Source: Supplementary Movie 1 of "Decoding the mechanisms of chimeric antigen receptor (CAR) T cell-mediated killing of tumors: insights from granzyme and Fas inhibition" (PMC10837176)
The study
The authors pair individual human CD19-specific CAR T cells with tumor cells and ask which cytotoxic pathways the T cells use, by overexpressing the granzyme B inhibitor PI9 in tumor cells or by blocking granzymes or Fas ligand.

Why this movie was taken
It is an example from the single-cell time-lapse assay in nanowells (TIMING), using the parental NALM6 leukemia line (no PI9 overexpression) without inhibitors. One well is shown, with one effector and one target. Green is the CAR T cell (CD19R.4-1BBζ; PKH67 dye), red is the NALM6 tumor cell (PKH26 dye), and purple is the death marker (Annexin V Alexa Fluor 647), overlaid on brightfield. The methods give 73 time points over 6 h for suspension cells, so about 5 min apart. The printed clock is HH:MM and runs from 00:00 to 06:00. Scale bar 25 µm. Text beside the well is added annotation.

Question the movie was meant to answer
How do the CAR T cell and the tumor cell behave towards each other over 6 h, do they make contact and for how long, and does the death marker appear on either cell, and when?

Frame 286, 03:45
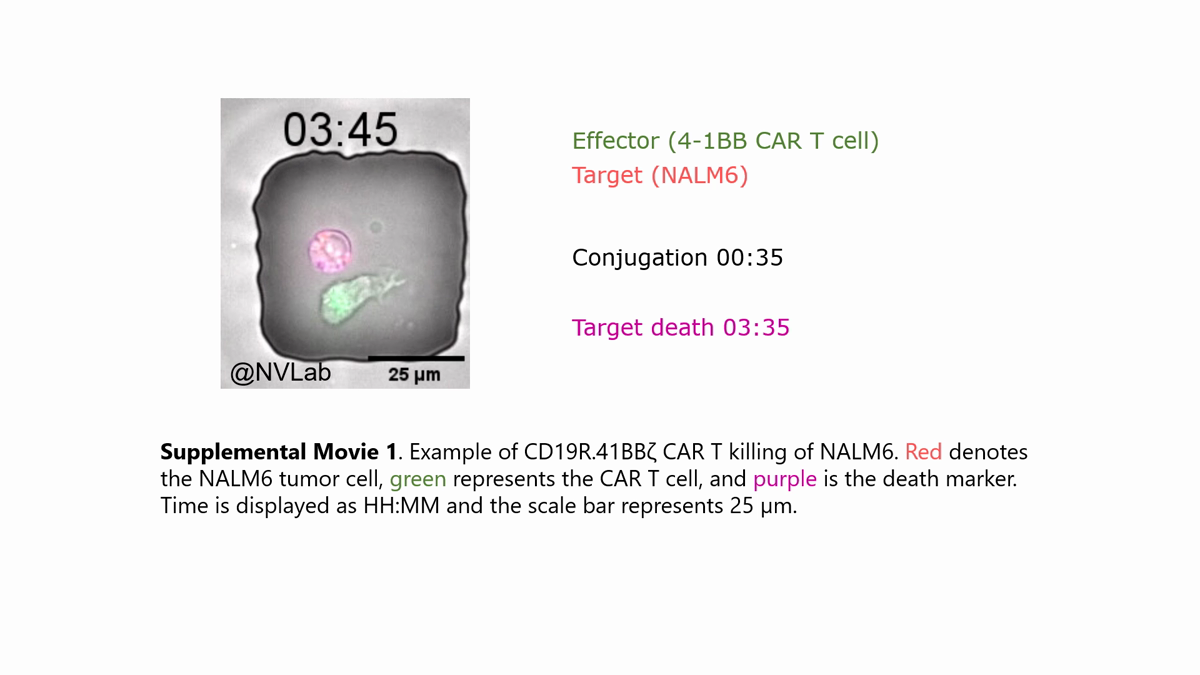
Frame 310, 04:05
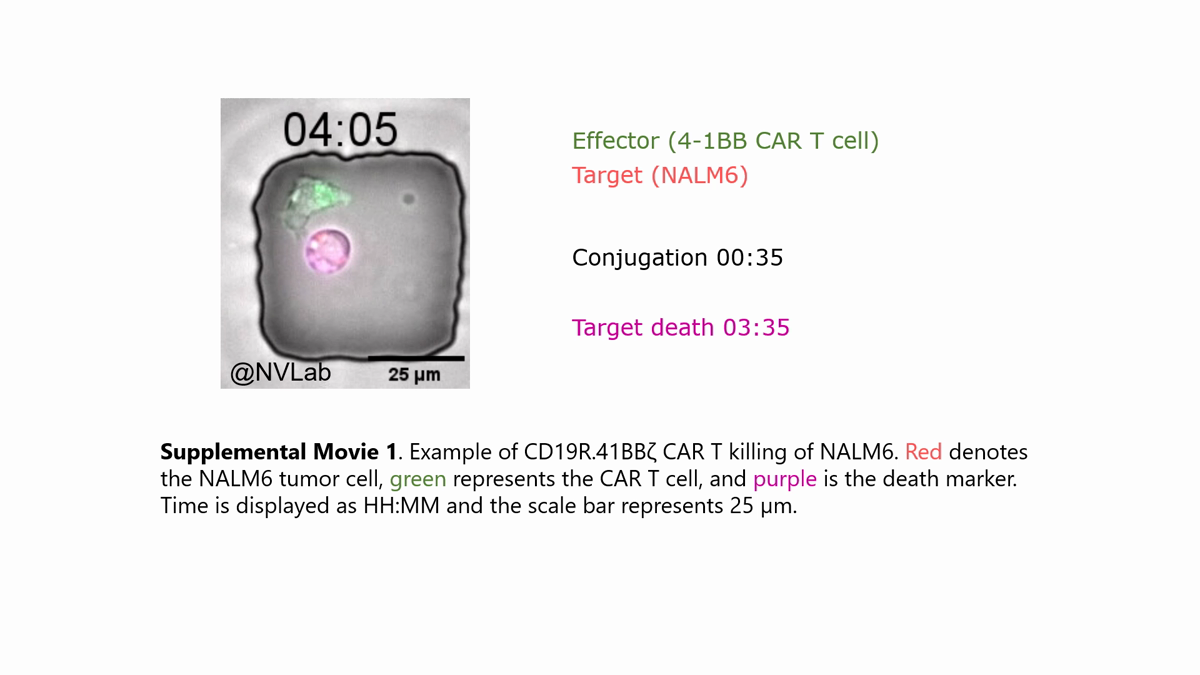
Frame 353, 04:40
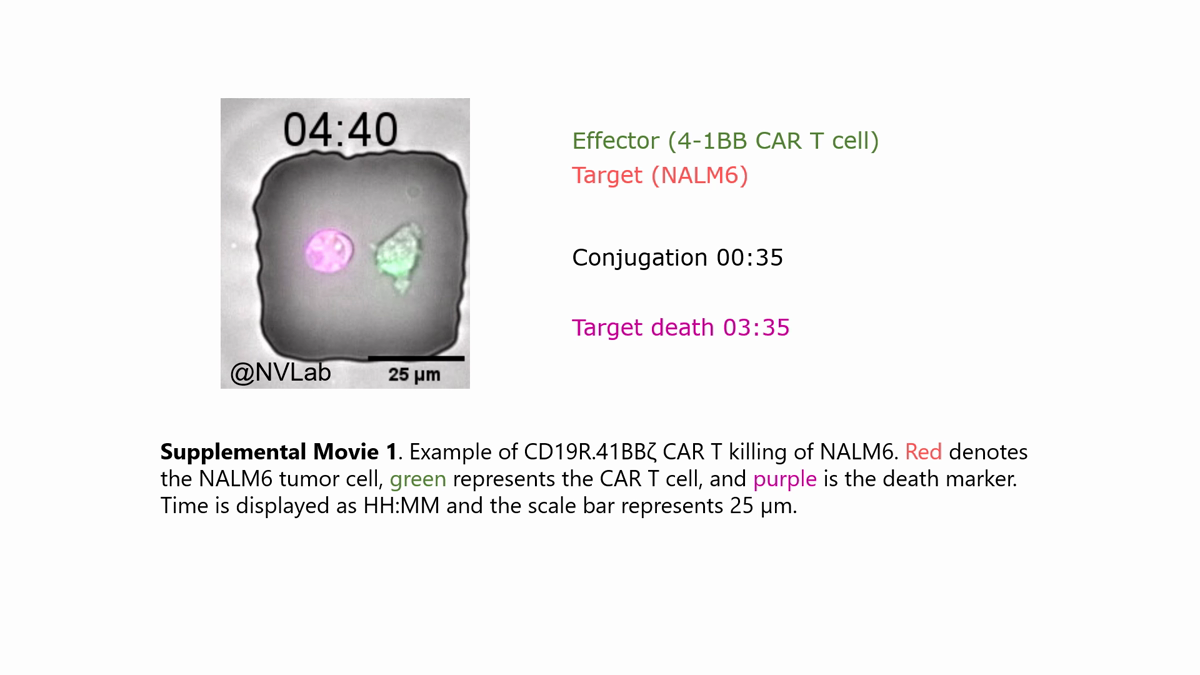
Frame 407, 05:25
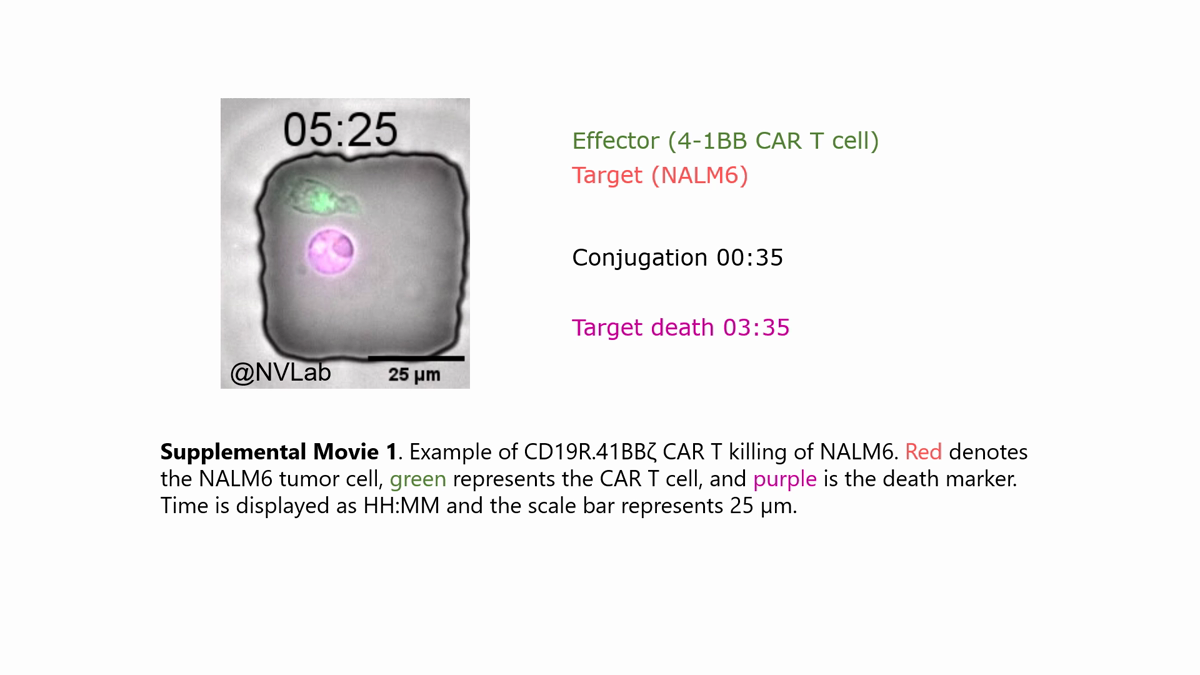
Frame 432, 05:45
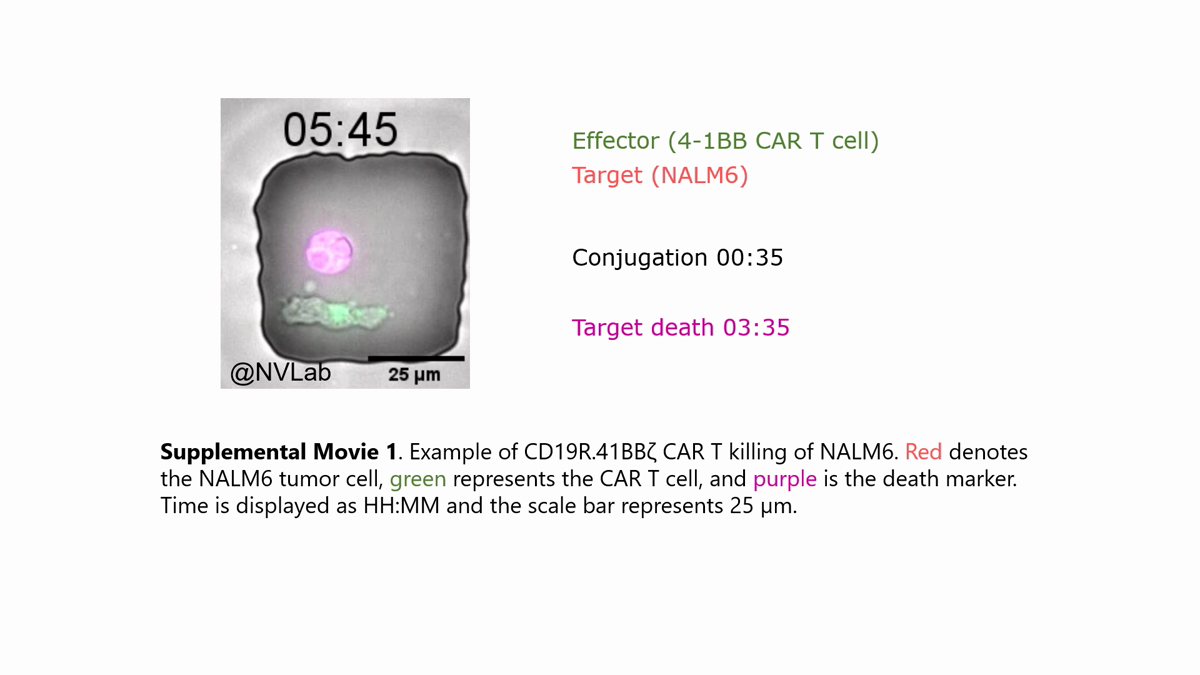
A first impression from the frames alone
Blebbing target becomes a round, partitioned balloon instead of fragmenting, so death may shift toward a lytic form. Seen: the target contracts and blebs at 03:10, yet by 03:20 is round again, with a dense inner body inside a wider envelope. It then stays about 12 µm across, slightly larger than at the start, with no apoptotic bodies by 06:00. Classical apoptosis often ends in shrinkage and fragments. Established knowledge: caspase-3 or granzyme B can activate gasdermin E, and CAR T cells can cause gasdermin-E-dependent pyroptosis in B leukaemia cells. Inference: membrane permeabilisation by gasdermin, perforin or secondary necrosis could relax the blebs into one balloon. The notes call it apoptosis and do not test this alternative. Fusion or retraction of blebs within ordinary apoptosis also fits.

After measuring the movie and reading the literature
Dying leukaemia cell blebs, then rounds up whole
In all four films of CAR T cell killing in this paper, the dying tumour cell bubbles and then becomes one smooth round body instead of falling into pieces, but whether its membrane has burst was not tested, and a figure in the paper shows a similar rounded cell still full of its fluorescent protein.

The first reader's observation holds for this cell. The NALM6 target bulges at 03:05, shows a contracted dense body with blebs at 03:10, is a teardrop at 03:15 and is round again by about 03:20-03:25, with the dense body inside a wider envelope. It stays whole to 06:00. Its width is 44-48 px before contact and 49-52 px in the last hour, about 12 to 13 um. Dye changes could supply that growth; shrinkage is excluded.

The ending repeats in 4 of 4 movies. NALM6-PI9 blebs for about ten minutes and both SkOV3 targets for about two hours before becoming one smooth body. Movie 2 shows no net swelling, movie 3 keeps one small vesicle, and movie 4 is cut by the frame. All four are selected killing examples.

The lytic interpretation cannot be decided. The tests it needs, an impermeant dye, a free cytosolic protein and gasdermin or caspase controls, are absent and cannot be run here. Two measurements go against lysis as the cause of re-rounding. First, the paper's Fig. 3F shows a NALM6 reporter cell that becomes irregular at 0:20 and is round at 0:45 while still full of GFP, although that GFP may be held by the membrane or nucleus. Second, annexin starts before re-rounding by about half an hour in movie 4 and over an hour in movie 3. Rim contrast does fade late, but it was already low at 02:55 and recovers in some late frames.

I therefore favour apoptosis with blebs that retract or merge, followed by slow secondary necrosis (about 60%), with intact apoptosis to the end as the main rival. Gasdermin E is a possible contributor only: one paper links it to ballooning, a review to CAR T killing of B leukaemia, and two papers find it dispensable elsewhere.

The paper shows the shape sequence in its movies and, as a reporter example, in Fig. 3F, without discussing it. Fig. 2E's 3:35 panel resembles movie 03:15, so it may carry a time offset. T-cell-induced apoptosis passing to secondary necrosis with volume increase is already published for NALM6. What remains is a small practical point: in 4 of 4 movies the printed death time comes after blebbing has begun, by about half an hour in movie 1 and over an hour in the others, so it times a later step than the start of death.

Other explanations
1. Ordinary apoptosis, blebs retract or fuse, membrane tight to the end of the movie: about 25%. For: unchanged size just after re-rounding, GFP kept in Fig. 3F, early annexin not brighter at the centre. Against: late pallor and enlargement.
2. Permeabilisation itself causes the re-rounding (the first reader's idea): about 10%. For: close in time with annexin rise in movie 1. Against: Fig. 3F; annexin rises before re-rounding by about 30 min in movie 4 (03:06-03:18 against 03:42) and by over an hour in movie 3 (01:24).
3. Focus, display or splice artefact: under 3%. Against: four wells, independent images, plus Fig. 3F.
4. Direct perforin lysis or necroptosis-like killing: under 5%. Against: the target stays intact for over 2 h, then contracts and blebs after the T cell has moved away. NK cells can kill epithelial targets this way.
Cutting across these: gasdermin E involvement, about 20%, untested. For: reported for CAR T cells on B leukaemia cells, via a review. Against: Jurkat and THP-1 disassembly and necrosis do not need it; secondary necrosis can be independent of it. Two PI9 targets also re-round, but PI9 leaves caspase routes open, so this does not test it.

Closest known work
Nearest: PMC9043813 (opened passages). NALM6 with a FRET caspase reporter under human CD8 T cells: apoptosis, secondary necrosis after apoptosis (sudden signal loss with volume increase) and primary necrosis separated, with timing. Same target line and probably same outcome; differs in natural T cells and in having a leakage readout.
PMC5216131 (opened passages): blebbing then ballooning with gasdermin E, fragmentation without it, in macrophages.
PMC6288192 (opened) and PMC12697764 (opened): counter-evidence on gasdermin E.
PMC8720079 (opened): gasdermin E permeabilisation kinetics after anti-Fas.
PMC10725489 (opened): review of CAR T gasdermin E pyroptosis in B leukaemia; the cited primary paper was not opened.
PMC10563152 (opened): TIMING wells, Annexin V late or absent in many melanoma deaths.
PMC8323222 (opened): NK necrotic killing of epithelial targets.
Left as new: only the same bleb-to-round ending in 4 of 4 CAR T killing movies, two with PI9.

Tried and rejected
Fixed colour threshold gave apparent growth from 50 to 69 px: inflated by annexin halo, replaced by half-maximum outline. Brightfield circle fits unstable. Annexin radial profile as proof of entry: rejected for clipping, chroma blur and an edge-weighted early profile. My earlier claim that annexin marks the collapse of the blebs was dropped: it starts clearly before re-rounding in movies 3 and 4 and during blebbing in movie 1. In movie 2 B minus G creeps up from about 03:45-03:50 but red changes too, so its onset is uncertain. My earlier estimate for lysis as the cause was lowered after Fig. 3F.

